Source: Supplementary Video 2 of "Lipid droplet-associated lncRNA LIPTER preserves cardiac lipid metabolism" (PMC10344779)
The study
The authors examine a human long non-coding RNA, LIPTER (LINC00881), in cardiomyocytes made from human induced pluripotent stem cells (hiPSC-CMs), and ask what it does in lipid droplet handling and lipid metabolism.

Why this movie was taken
To follow the RNA and lipid droplets together in living wild-type hiPSC-CMs. LIPTER carries MS2 stem-loops and is seen through a YFP-tagged MS2 coat protein (green); coat protein not bound to RNA is also fluorescent. Lipid droplets are labelled with Rhodamine B-palmitic acid (red). Green and red overlap looks yellow. Single merged view; the blue outline marked N is the authors' annotation for the nucleus. The methods describe live imaging with a 60x oil lens, one image every 3 min for 4 h (81 images), exported at 16 frames per second; this file has about 148 distinct frames, so the real time per frame is unsure. No clock or scale bar is visible in the frames supplied.

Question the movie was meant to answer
Where are the LIPTER and lipid droplet signals in the living cell, and how do their positions relate over time?

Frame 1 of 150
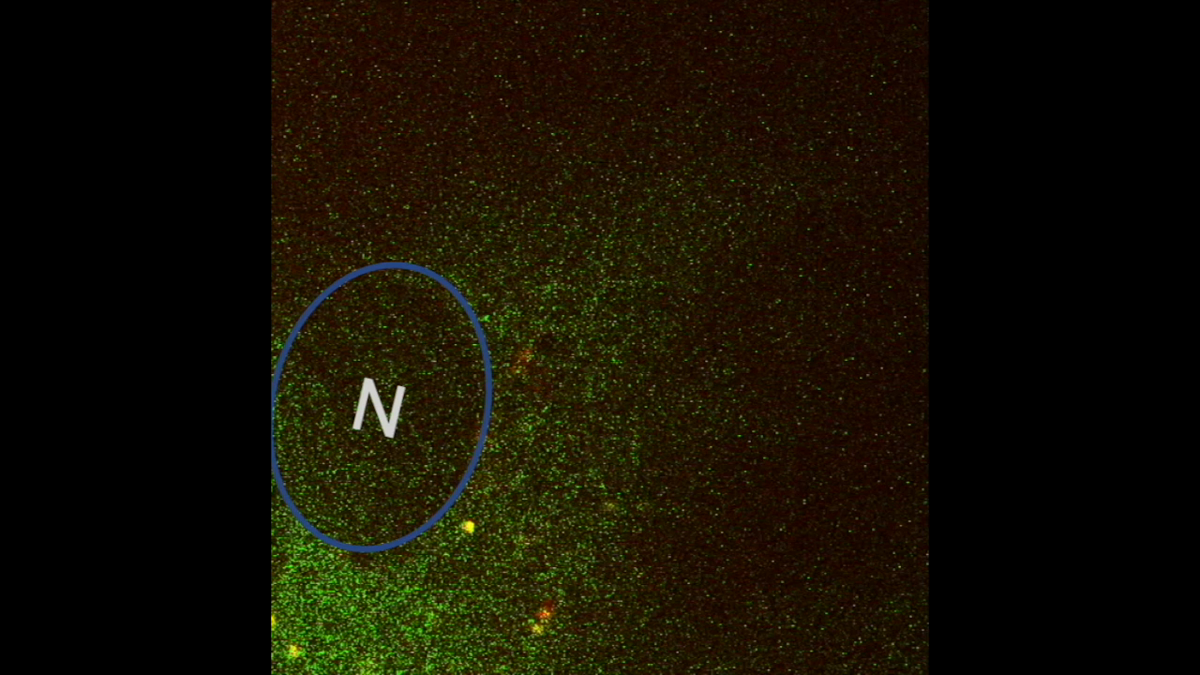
This is part of a living human cardiomyocyte, a cell that draws most of its energy, when mature, from fatty acids oxidised in mitochondria. Fatty acids that are not burned at once are esterified and stored in lipid droplets, neutral-lipid cores wrapped in a phospholipid monolayer; in other cells, droplets move along the cytoskeleton and contact mitochondria to hand over fuel. The experiment asks whether the long non-coding RNA LIPTER, followed through MS2 coat protein-YFP, accompanies droplets loaded with Rhodamine B-palmitic acid.

At the start, coat protein is spread diffusely through the cytoplasm, densest beside one end of the nucleus and weaker within the nucleus. Much of this haze may be unbound coat protein, so it cannot be read as LIPTER alone. The labelled lipid sits in a few discrete perinuclear spots, probably individual droplets or small clusters. The brightest, just outside the nuclear outline, carries both signals; farther out, a neighbouring pair differs, one spot mostly lipid and the other mixed, and a faint patch beside the nucleus is mainly lipid. LIPTER may therefore associate with some droplets more than others, but overlap at this resolution, or spectral bleed-through, does not prove binding. Sustained joint movement would strengthen the case for association.

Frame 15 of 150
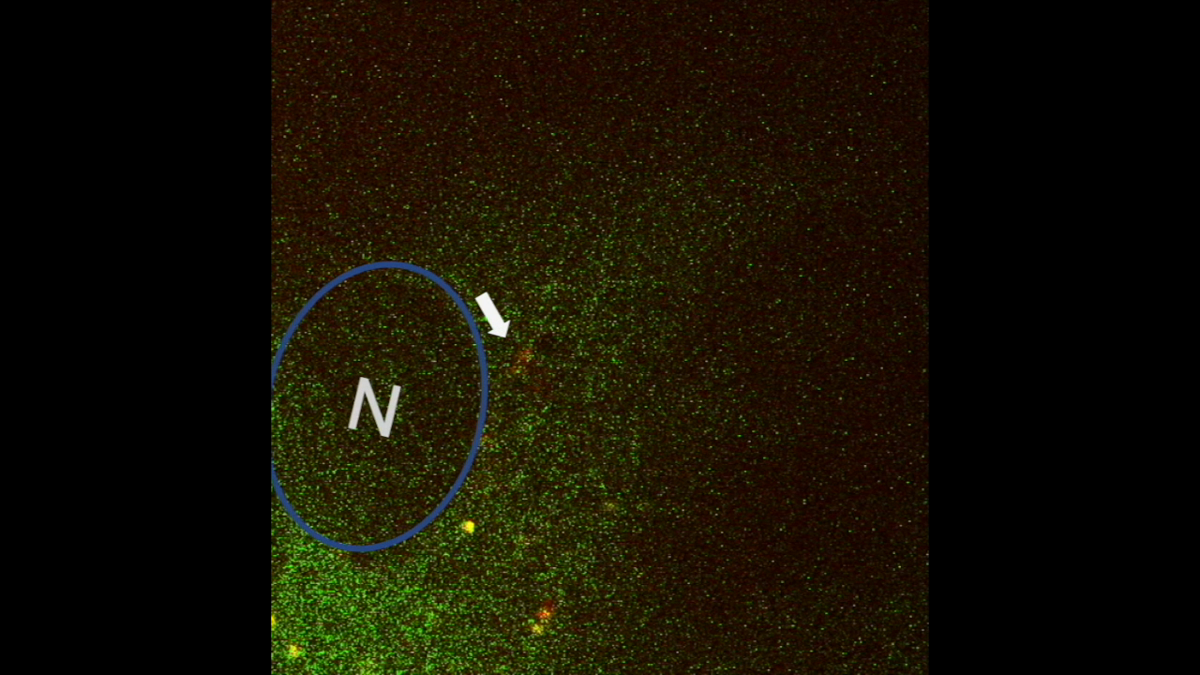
The cell shows no biological change here: every droplet keeps its place and its balance of coat protein to lipid. The fine speckle of the coat-protein haze also looks the same throughout, so this is probably one exposure held while the authors' arrow fades in. The stillness therefore says nothing about whether droplets are anchored, or whether LIPTER stays with them over time.

The arrow singles out the faint, mostly lipid patch beside the nucleus, where a little mixed signal sits along its nuclear-facing edge. This patch may be a small droplet cluster, or palmitate in nearby membranes, since the tracer marks fatty acid and its products rather than droplets alone. A weak lipid-rich spot now visible at the nuclear border was uncovered as the drawn outline shifted, so it is not a newly formed droplet. The outline marks the nuclear edge only approximately, which limits how precisely perinuclear positions can be judged.

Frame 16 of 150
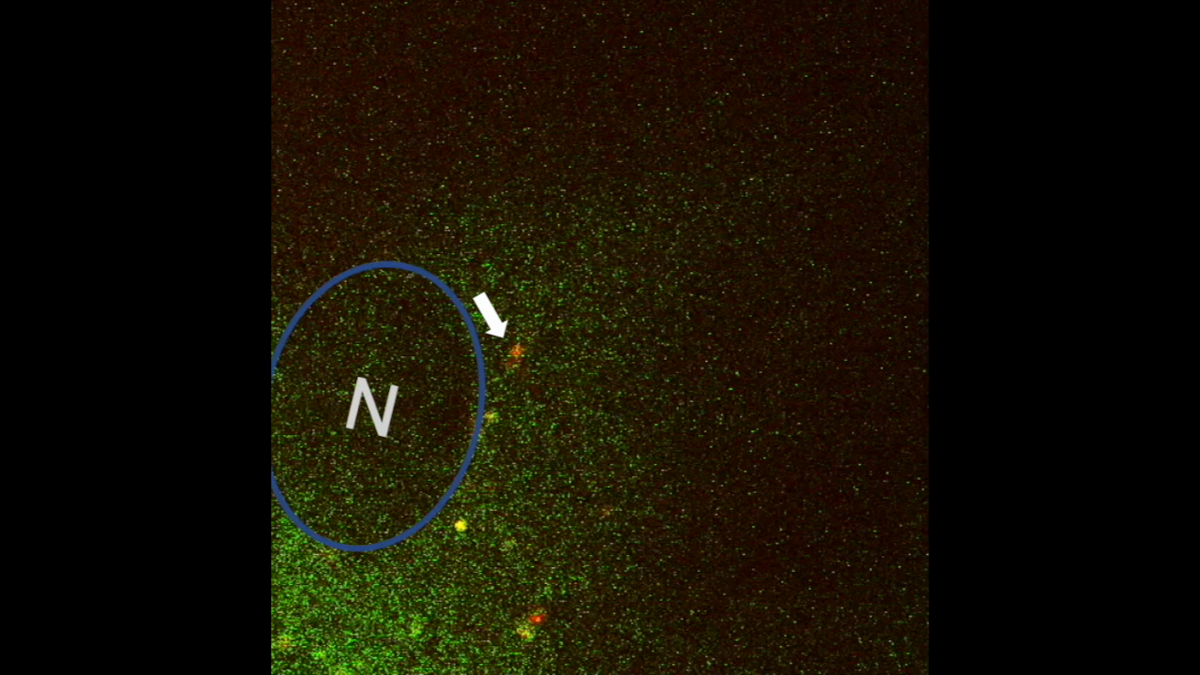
A new exposure now shows the living cell at a later moment, with the coat-protein grain redrawn everywhere, which supports the held-image reading of the opening. The main droplets have shifted the same way, toward the nuclear side, by similar amounts. This looks more like movement of the whole cell, from contraction or drift, than motor-driven transport. The small differences left over could be local jostling.

The brightest perinuclear spot keeps its coat-protein and lipid signals together through the shift, and the neighbouring pair stays together, one member mostly lipid and the other mixed. Coat protein thus remains with the same droplets across this step, though a shared shift is weak evidence of binding. The arrowed patch becomes more compact and lipid-bright, and a mixed spot appears against the nuclear border. Droplets gathering or arriving there could explain these changes, but so could a slight change of focus, so I would not call either new droplet formation or LIPTER recruitment.

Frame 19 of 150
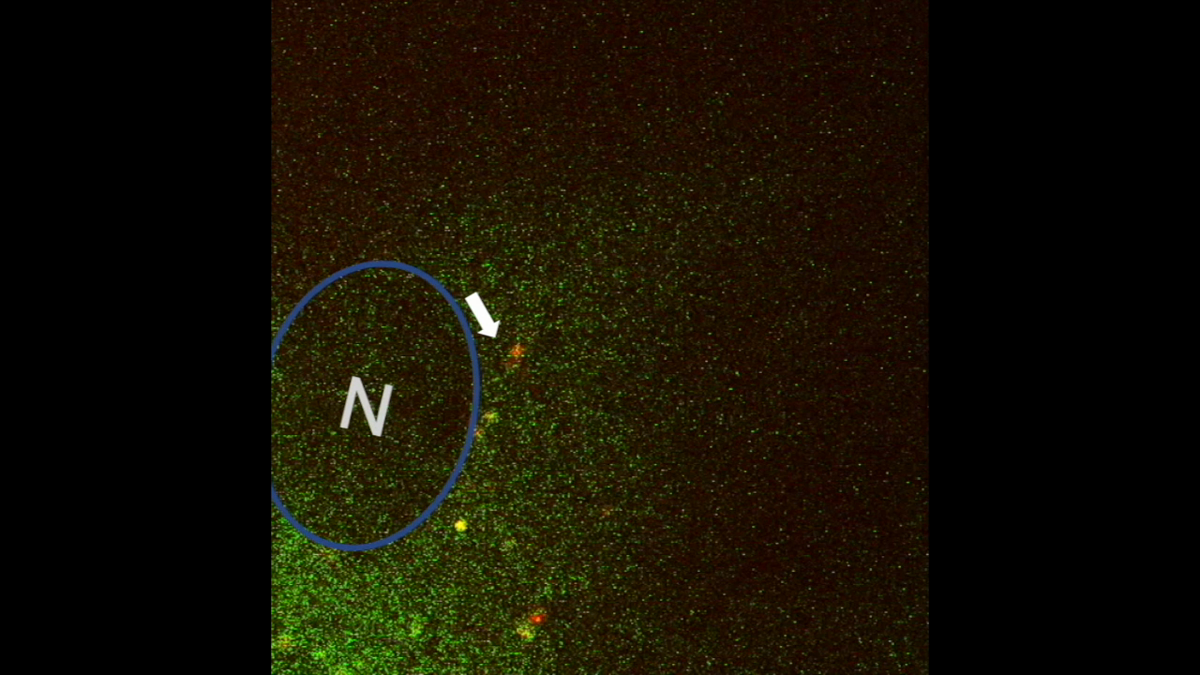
The cell shows no measurable change over this interval. The droplets and the grain of the coat-protein haze are the same throughout, so this is again one exposure held while the annotations slide. It adds no evidence on whether droplets are anchored or LIPTER stays with them. The nuclear outline and arrow move although the lipid patch does not, so their motion cannot be read as nuclear migration or droplet transport.

As the outline moves aside, it exposes a small lipid-rich spot beside the mixed spot at the nuclear border. The two probably form a small perinuclear group in which the coat-protein share differs from spot to spot, as it does in the more distant pair. The exposed spot was already present under the outline and may be the weak border spot noted earlier. The outline may also have hidden part of this group before, one more reason not to treat the mixed spot's appearance as droplet arrival.

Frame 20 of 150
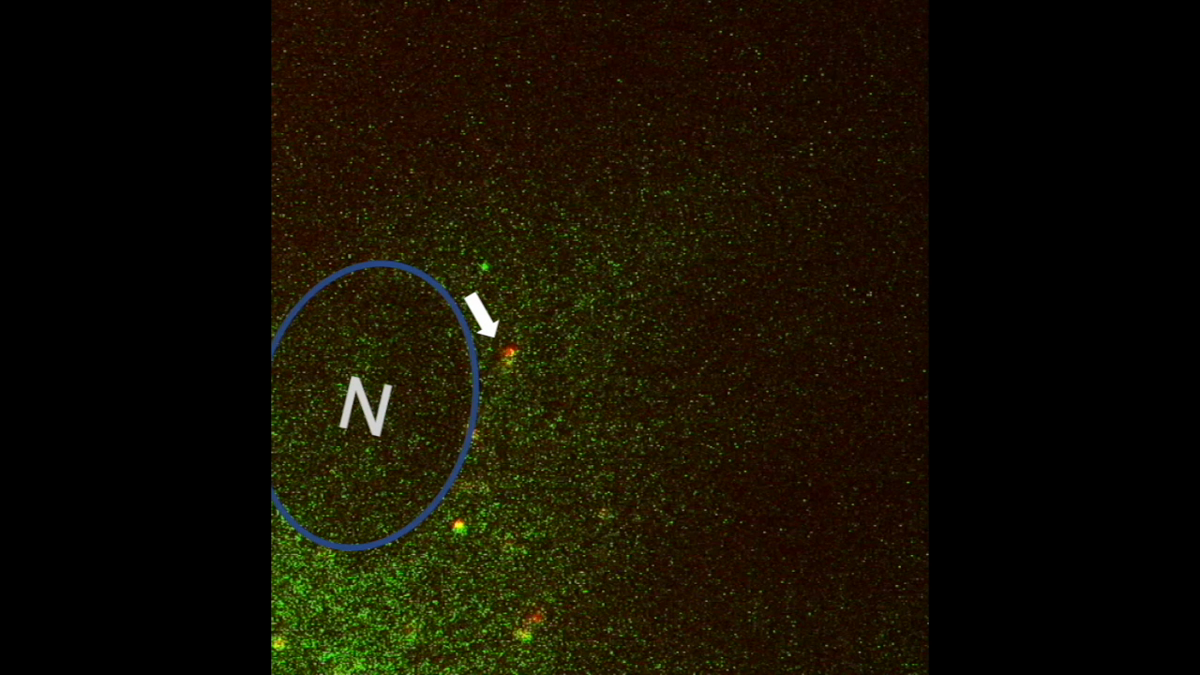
The living cell is seen at a new moment, and its droplets now behave less uniformly. The arrowed lipid patch shifts toward the nucleus by more than the brightest spot or the distant pair, so it probably has some local movement of its own, whether jostling or short transport. A mixed coat-protein signal now lies along its lower side.

In the brightest spot, the signals have partly separated, with lipid above and coat protein below. The arrowed patch is offset the same way, so cell movement between sequentially recorded channels could explain this as well as LIPTER sitting beside the droplet.

A compact coat-protein spot without evident lipid becomes clear just outside the nucleus, where the previous exposure held only a faint trace. It could be a LIPTER-containing particle not on a droplet, or a coat-protein aggregate; lipid bleed-through is unlikely. Brightening at a site already weakly occupied suggests entry into focus rather than fresh nuclear export, though one step cannot decide. The mixed spot at the nuclear border fades, which likewise does not establish droplet loss.

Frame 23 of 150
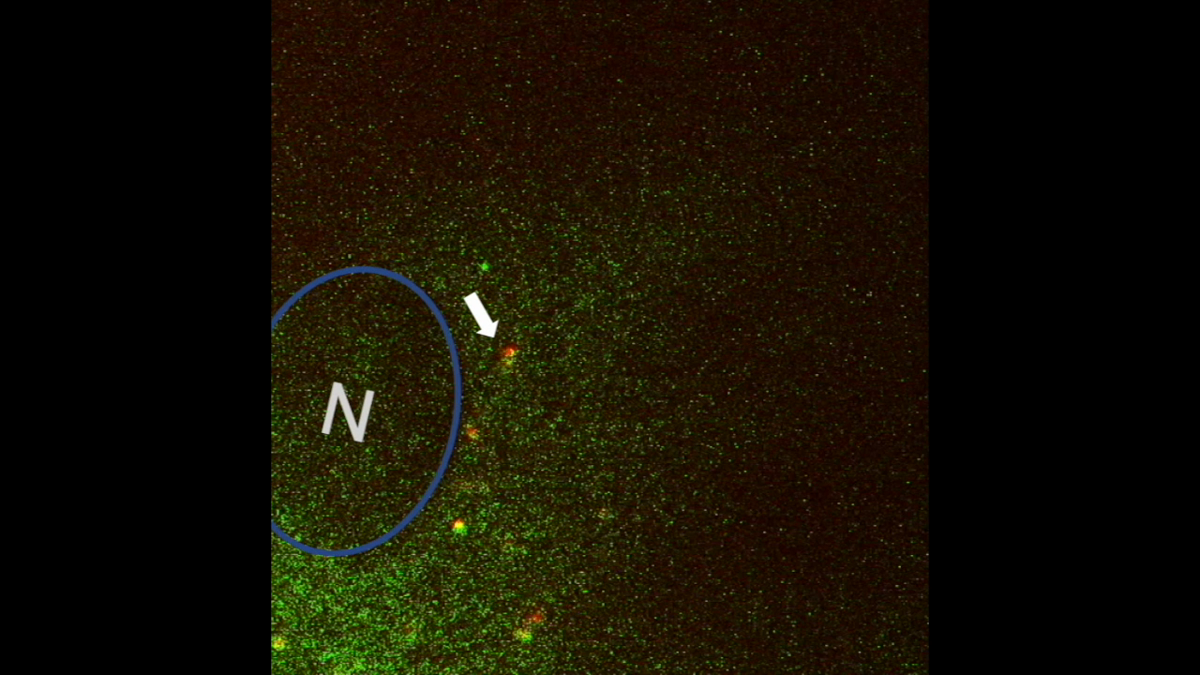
The cell shows no new behaviour here: the droplets, the coat-protein-only spot and the grain of the haze are all unchanged, so this is the same exposure held while the nuclear outline slides aside. The persistence of the coat-protein-only spot therefore adds no evidence that it is a stable LIPTER particle.

The retreating outline does uncover a small spot at the nuclear border that carries both lipid and coat protein. It lies close to where the lipid-rich member of the border group stood before, and is probably that droplet. Its mixed neighbour sat farther out, clear of the outline, and is still missing, so the group probably holds two droplets that pass in and out of focus separately.

The uncovered spot's lipid lies slightly above its coat protein, the same direction of offset as in the brightest spot and the arrowed patch. A shared direction across separate droplets favours a shift between channels, from cell movement or registration, over LIPTER sitting on one side of each droplet.

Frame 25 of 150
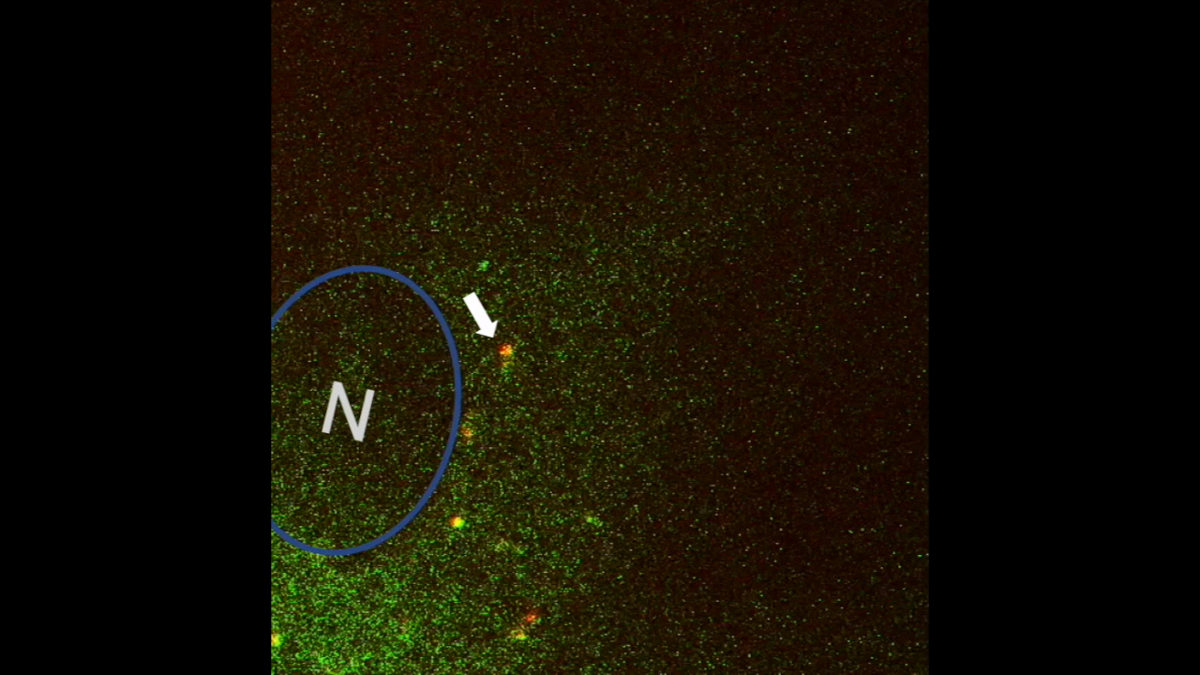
The living cell appears at a new moment, and its droplets shift a little toward the nuclear side. The brightest spot, the arrowed patch, the spot at the nuclear border and the distant pair all move by similar small amounts, about a fiftieth of a nuclear width, so movement of the whole cell probably accounts for most of this.

Every lipid spot that carried coat protein still does. In both the brightest spot and the arrowed patch, lipid is displaced upward and toward the nucleus relative to coat protein. One direction shared by separate droplets is most simply a small shift between the two recorded channels, so it should not be read as LIPTER sitting on one side of a droplet. The patch has the larger offset, so uneven coat-protein loading within it remains possible.

The coat-protein-only spot persists almost unmoved, so it is probably a real particle rather than noise. Farther out in the cytoplasm, a coat-protein-rich spot appears near an earlier faint mixed one; whether they are the same particle is unclear.

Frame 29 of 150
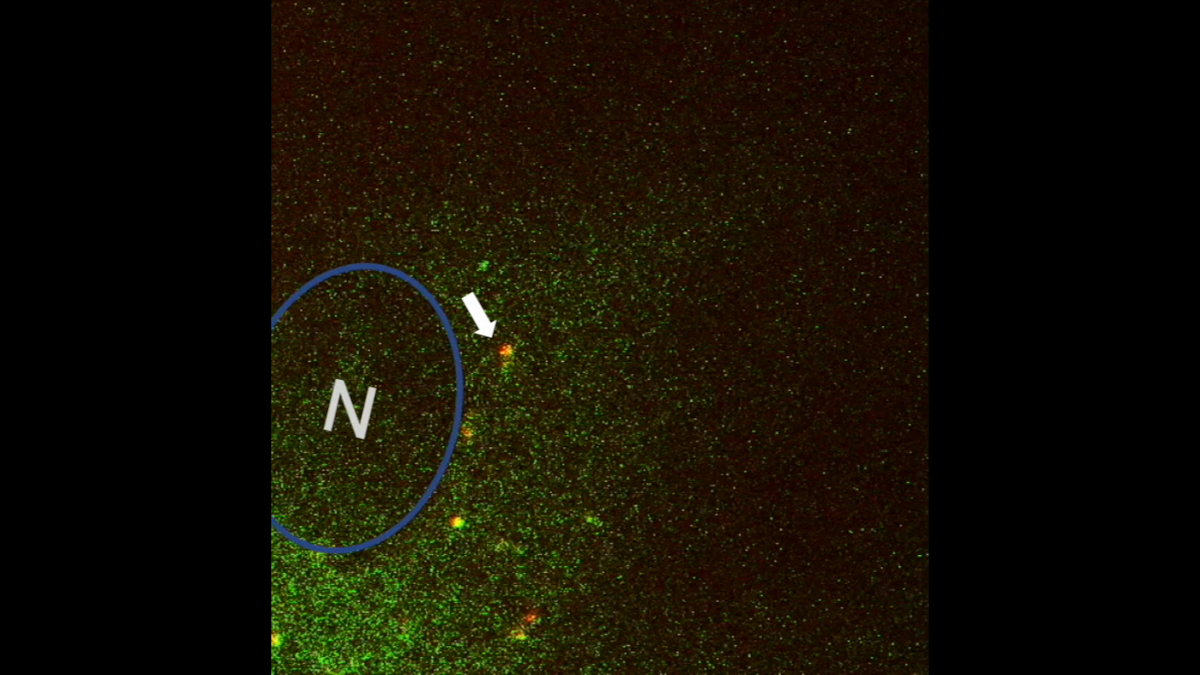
The cell shows no change over this interval. The droplets, the coat-protein-only spot and the grain of the haze are the same throughout, so the exposure is still being held while the nuclear outline creeps toward the droplet at the nuclear border. The lack of motion is therefore not evidence of anchored droplets or stable LIPTER association.

The held view does add one detail. Above the border droplet lies a faint signal with both lipid and coat protein, about where the mixed member of the border group would be. It is probably that second small droplet, weakly in focus, rather than coat protein displaced from the first droplet.

Exposures have recently changed about every four to five frames. If they are 3 min apart, as the methods suggest, droplets have moved only a small fraction of a nuclear width in minutes. That is slow net movement, though faster back-and-forth runs between exposures would be missed.

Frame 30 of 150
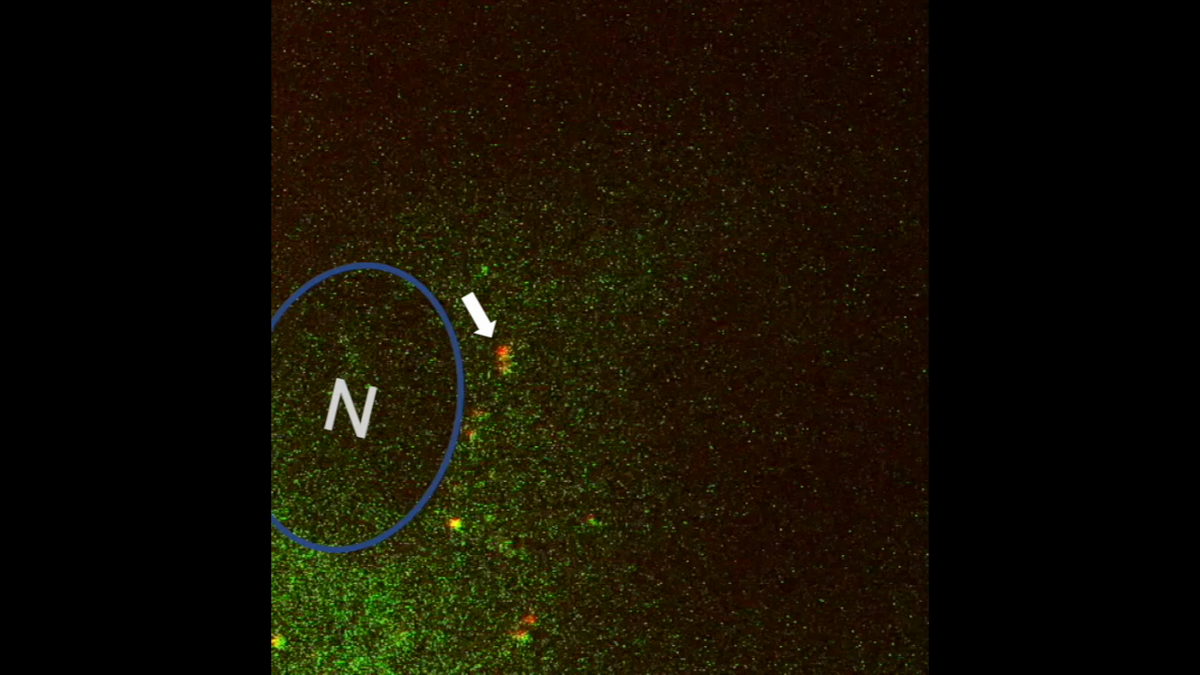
The droplets now move by small amounts in different directions, so local jostling or short transport contributes alongside any whole-cell movement. In this new exposure, the brightest droplet edges toward the nucleus while the lower spot at the nuclear border moves slightly away. The coat-protein-only spot also shifts but still shows no clear lipid.

The arrowed patch lengthens into an upper, mostly lipid part and a lower part where lipid and coat protein mix. It is probably two or more close droplets carrying different amounts of coat protein, which would explain the earlier offset better than LIPTER sitting beside a single droplet. The border site likewise resolves into two weak lipid-containing spots, favouring the second-droplet reading. Focus or small rearrangements could have separated them; division is not shown.

The coat-protein-rich spot farther out now has lipid against it, so it may be the earlier mixed particle. The brightest droplet keeps both signals, adding modest support for lasting association.

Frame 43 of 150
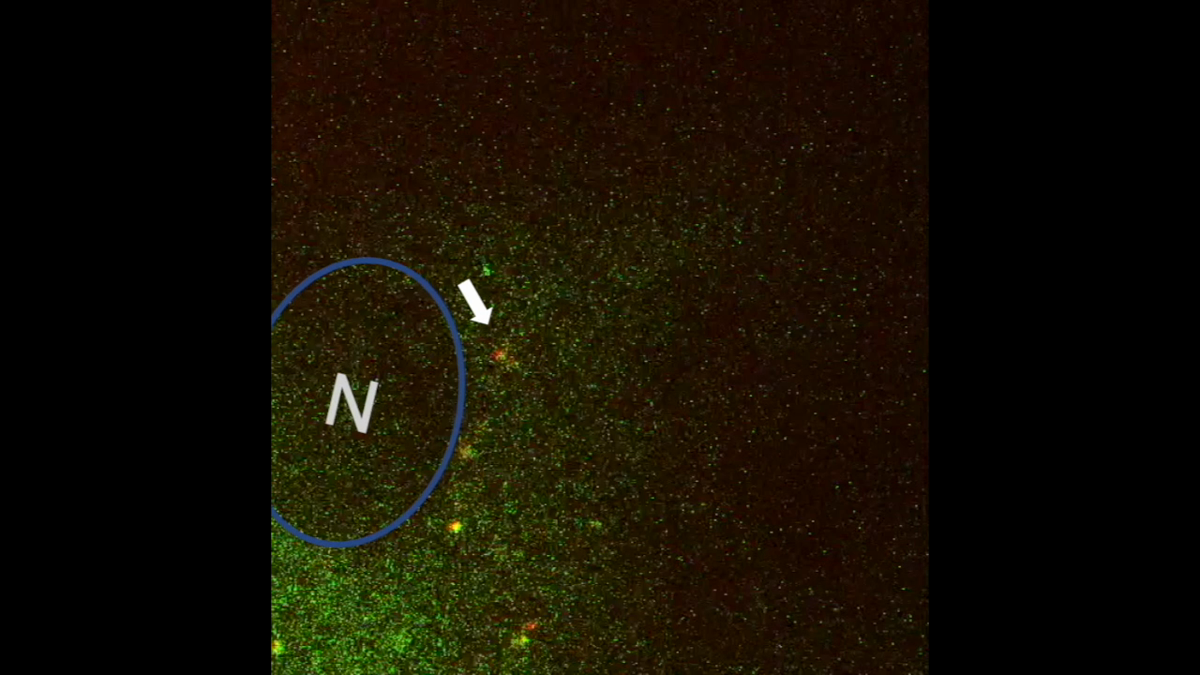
The droplets are now diverging in behaviour. Across two new exposures, most spots drift slightly the same way, parallel to the nuclear edge, probably with the whole cell. The lower droplet at the nuclear border travels two to several times farther, toward the brightest droplet. Its upper neighbour dims to a trace in both signals but edges the same way, more slowly, so the two probably remain separate. Sliding along the nuclear edge, by local transport or by flow next to the nucleus, fits better than merging.

In the arrowed cluster, lipid and coat protein first mix in both parts, then both dim, leaving a lipid-rich spot with a faint mixed one beside it. A turning cluster leaving the focal plane could do this; it need not mean lipid consumption or LIPTER release. The brightest droplet barely dims, so bleaching alone is an unlikely cause.

That droplet keeps both signals, and the distant pair keeps its mostly-lipid and mixed members. This persistence supports lasting association at some droplets. The coat-protein-only particle also endures without clear lipid.

